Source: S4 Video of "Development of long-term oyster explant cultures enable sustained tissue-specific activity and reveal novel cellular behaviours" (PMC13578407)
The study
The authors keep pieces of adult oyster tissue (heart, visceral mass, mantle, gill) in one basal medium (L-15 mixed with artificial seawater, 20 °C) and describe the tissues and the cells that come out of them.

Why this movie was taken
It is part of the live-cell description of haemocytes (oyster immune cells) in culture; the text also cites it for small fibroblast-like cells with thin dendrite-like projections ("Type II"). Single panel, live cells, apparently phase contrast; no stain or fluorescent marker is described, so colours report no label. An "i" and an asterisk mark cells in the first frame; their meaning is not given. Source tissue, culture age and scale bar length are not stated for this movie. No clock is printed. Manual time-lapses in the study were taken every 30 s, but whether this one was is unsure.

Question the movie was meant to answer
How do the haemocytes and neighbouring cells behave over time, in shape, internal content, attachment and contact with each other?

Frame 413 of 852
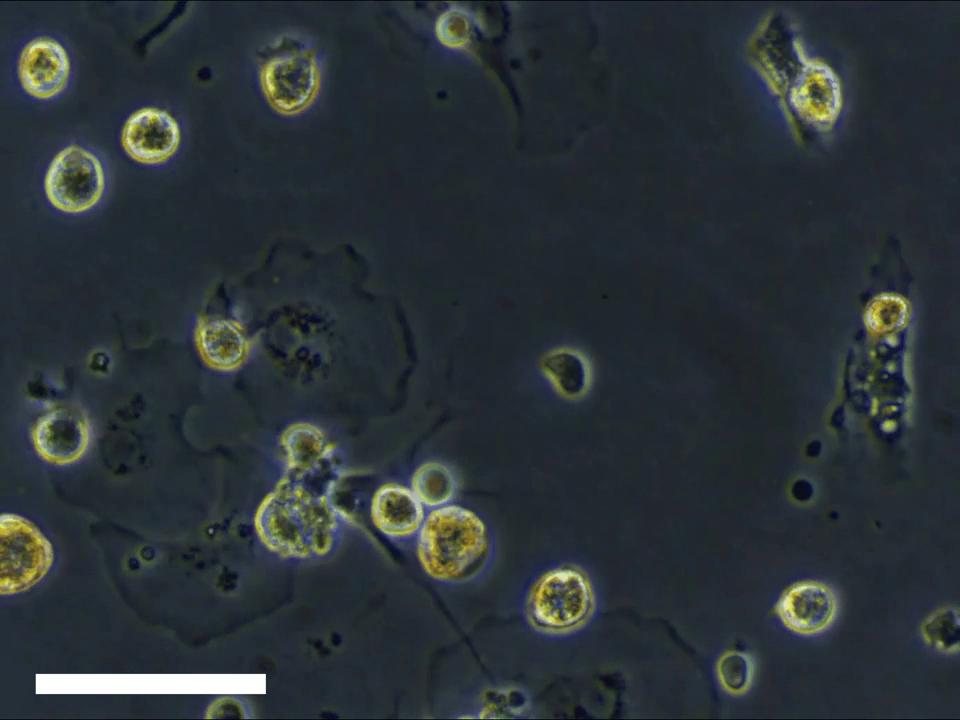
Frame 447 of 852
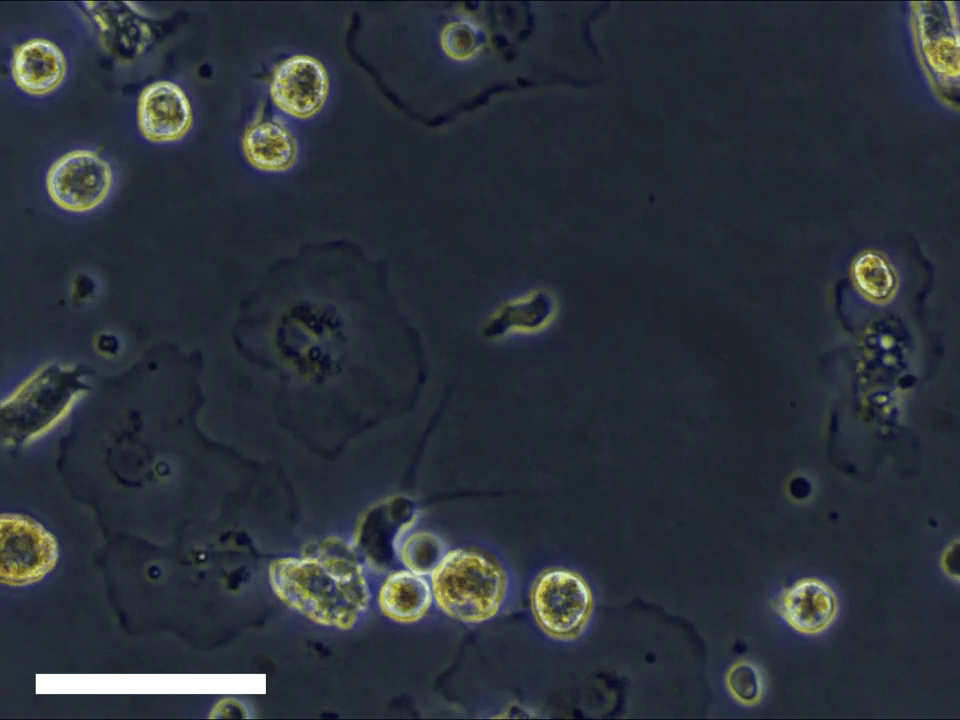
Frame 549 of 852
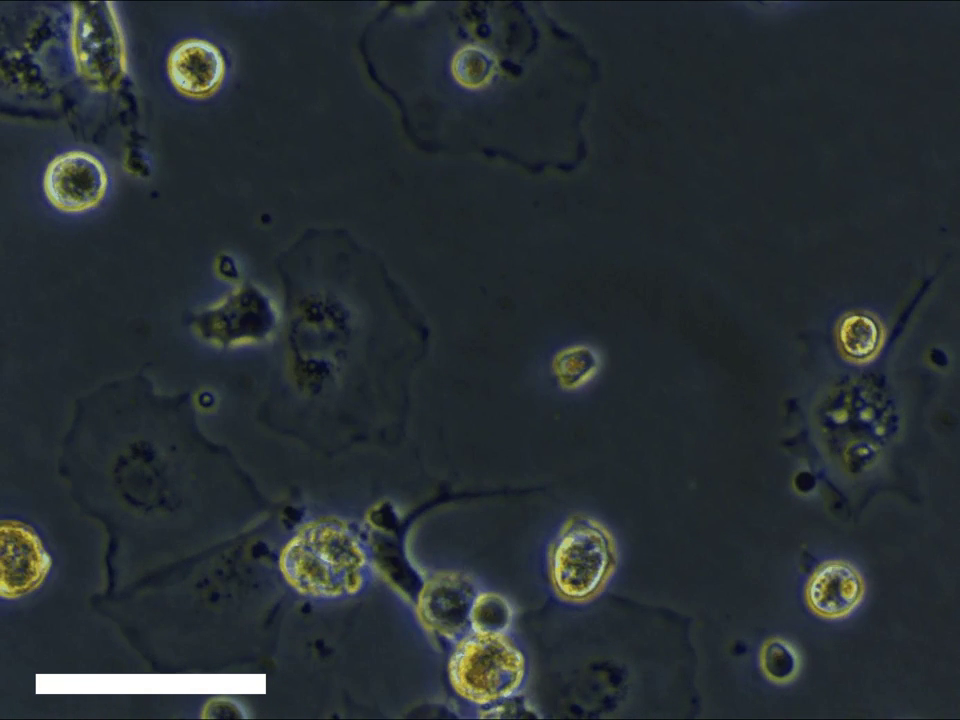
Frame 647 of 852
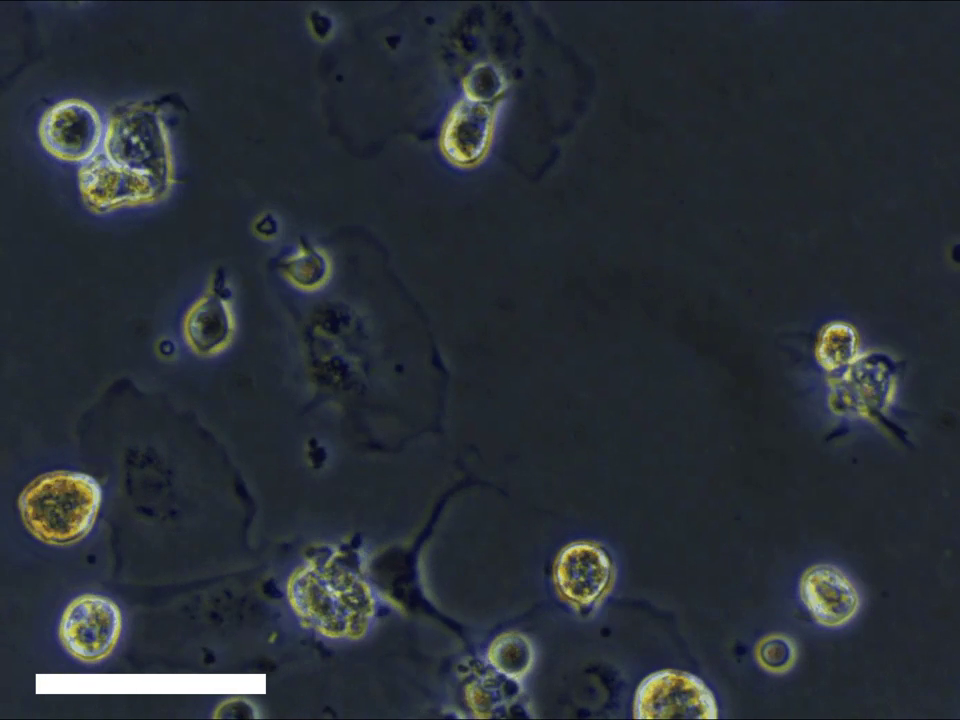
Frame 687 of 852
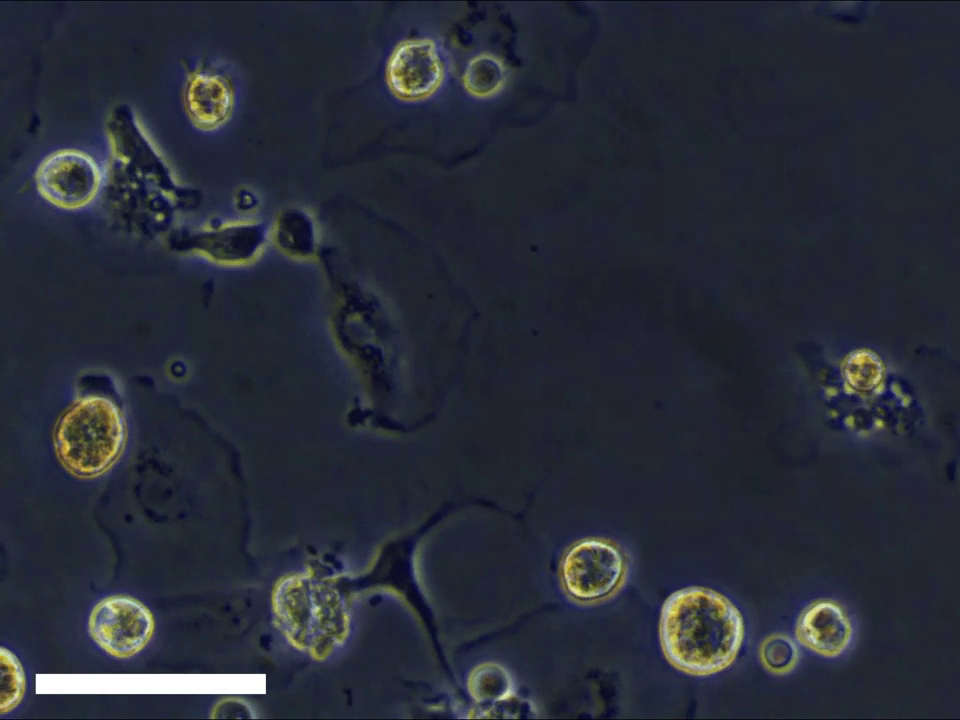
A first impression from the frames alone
Lobed cell shows persistent internal partitions, like a compact cluster or a cell-in-cell structure. Seen: the large cell becomes lobed like a mulberry, with bright lines dividing it into several compartments (clear at 509-534 and 771-811). It stays put, keeping this form to the end while other cells repeatedly change shape. Inference: it could be several tightly adherent cells, a multinucleate or vacuolated cell, a blebbing dying cell, or a cell holding engulfed cells. The notes treat it as one lobed cell and do not explain the partitions.

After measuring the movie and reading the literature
Lobed oyster-cell body visited by roving cells
A mulberry-like body in an oyster-cell movie shows shifting internal dividing lines; once a small cell merged into its outline and once a cell crawled out of it, but whether its two lasting parts are separate cells or one big cell cannot be told without stains.

The tests that would settle this, nuclear and membrane stains with optical sections and a viability reporter, cannot be run on this movie. What follows concerns one body in one movie.

The lobed body beside the dendritic (asterisk) cell is real. From 365 to the end it has a scalloped edge and bright internal lines, usually two large parts plus small knobs. It is less convex than all three round control cells measured (solidity 0.915 against 0.97-0.98).

Two parts of the first reading fail. The lines do not begin at 412: they are visible on the same body at 41-109, blur, and return at 155-211, 247-331 and 357-417. Nor does it simply keep its form: it becomes triangular at 443-465 and rounds by 477. Its interior pattern is less conserved over 20 images than in controls (0.31 against 0.49-0.68), though rotation may contribute and some stretches are stable.

Cells come and go around it. A roving cell wraps it from 259 and leaves at 349-361. A small cell merges into the outline at 421-427, and a cell peels away from a bright-bounded lower part at 465-477 and crawls off. That is one merge and one departure. Whether they are the same cell is unknown: at 451-455 both an upper compartment and a lower foot are visible. Whether the cell was within, above or below the body is also unknown.

The two lasting core parts never separated (0 of 2). Area speaks against growth by adding cells: it rose and fell around the traffic, but with overlapping ranges, rose again after 549 without a seen entry, and was about the same in frame 1 and frame 845 (6,149 and 6,241 px). Size is close to the largest single round cell.

I therefore favour a small adherent haemocyte cluster only at about 50%, with one large cell containing several bodies at about 30%. Dying-cell inspection, engulfment and fusion share the rest.

The other four movies do not show the same body. The S3 inset has a three-compartment body whose lines fade; S5 has a different, vacuolated cell.

The source text says granulocyte-like cells aggregate margin-to-margin with distinct boundaries and describes auricle cells with multiple internal bodies, both compatible with this. It does not describe this body in the passages read, and no figure could be opened. Bivalve haemocyte aggregation is well known. What is left as new is one cell-by-cell example, so interest is low.

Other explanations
1) One large granular cell, perhaps an auricle-type cell with multiple internal bodies, handled by neighbours: about 30%. For: round single look in frame 1, stable area, single-cell-like size; the paper describes cells with three or more internal bodies. Against: indented outline, and a cell peeling off a bounded part.
2) Dying or blebbing haemocyte palpated or scavenged: about 12%; can coexist with either reading. For: knobbly margin, dark fragments at 581-703, repeated visits. Against: stays refractile and rearranges to the end; viability untested.
3) Engulfment / cell-in-cell: about 5%. For: 1 merge into the outline. Against: a cell leaves about 12 images later; phase contrast cannot separate inside from over or under.
4) Multinucleate or fused cell: about 3%. Stained bilobed and multilobed nuclei exist in the paper and the S3 lines fade into one mass; here nuclei are not resolvable.
Artefact: unlikely. Lines recur over many distinct images and not in nearby round cells; held frames only stretch apparent duration.

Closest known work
Nearest is PMC13578407 (opened in passages): same cultures; states margin-to-margin granulocyte aggregation and multi-body auricle cells. Left as new: only the time course of one body, with 1 merge and 1 departure. PMC9024128 (opened in passages): bivalve haemocyte aggregation is an ordinary function, hyalinocytes often central; no live exchange in the passages read. PMC7271890 (opened in passages): Crassostrea gigas explant cultures with fibroblast-like cells dissociating from aggregations of rounded cells; other species, no tracking in the passages read. PMC10907354 (abstract only): entosis, with crescent outer nucleus and vacuole; neither could be resolved here. PMC10768004 (abstract only): multinucleated giant haemocytes in Zaprionus; no evidence of a syncytium here.

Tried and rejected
Nearest-centroid tracking lost the body from 361; replaced by hand-placed positions. In a check it appeared to sit on small cells of 2,314-2,755 px before the merge and 2,358-3,160 px after the departure; similar size is not identity. 'From 412' and 'stays put as a distinguishing feature' rejected. Area as a cell counter rejected: it changes without seen entries and shows no net gain. Compartments were not counted automatically or blind; no such test was run. Searches for haemocyte aggregate exchange, cell-in-cell and giant cells in molluscs found no direct match; only open PMC titles and abstracts were searched.

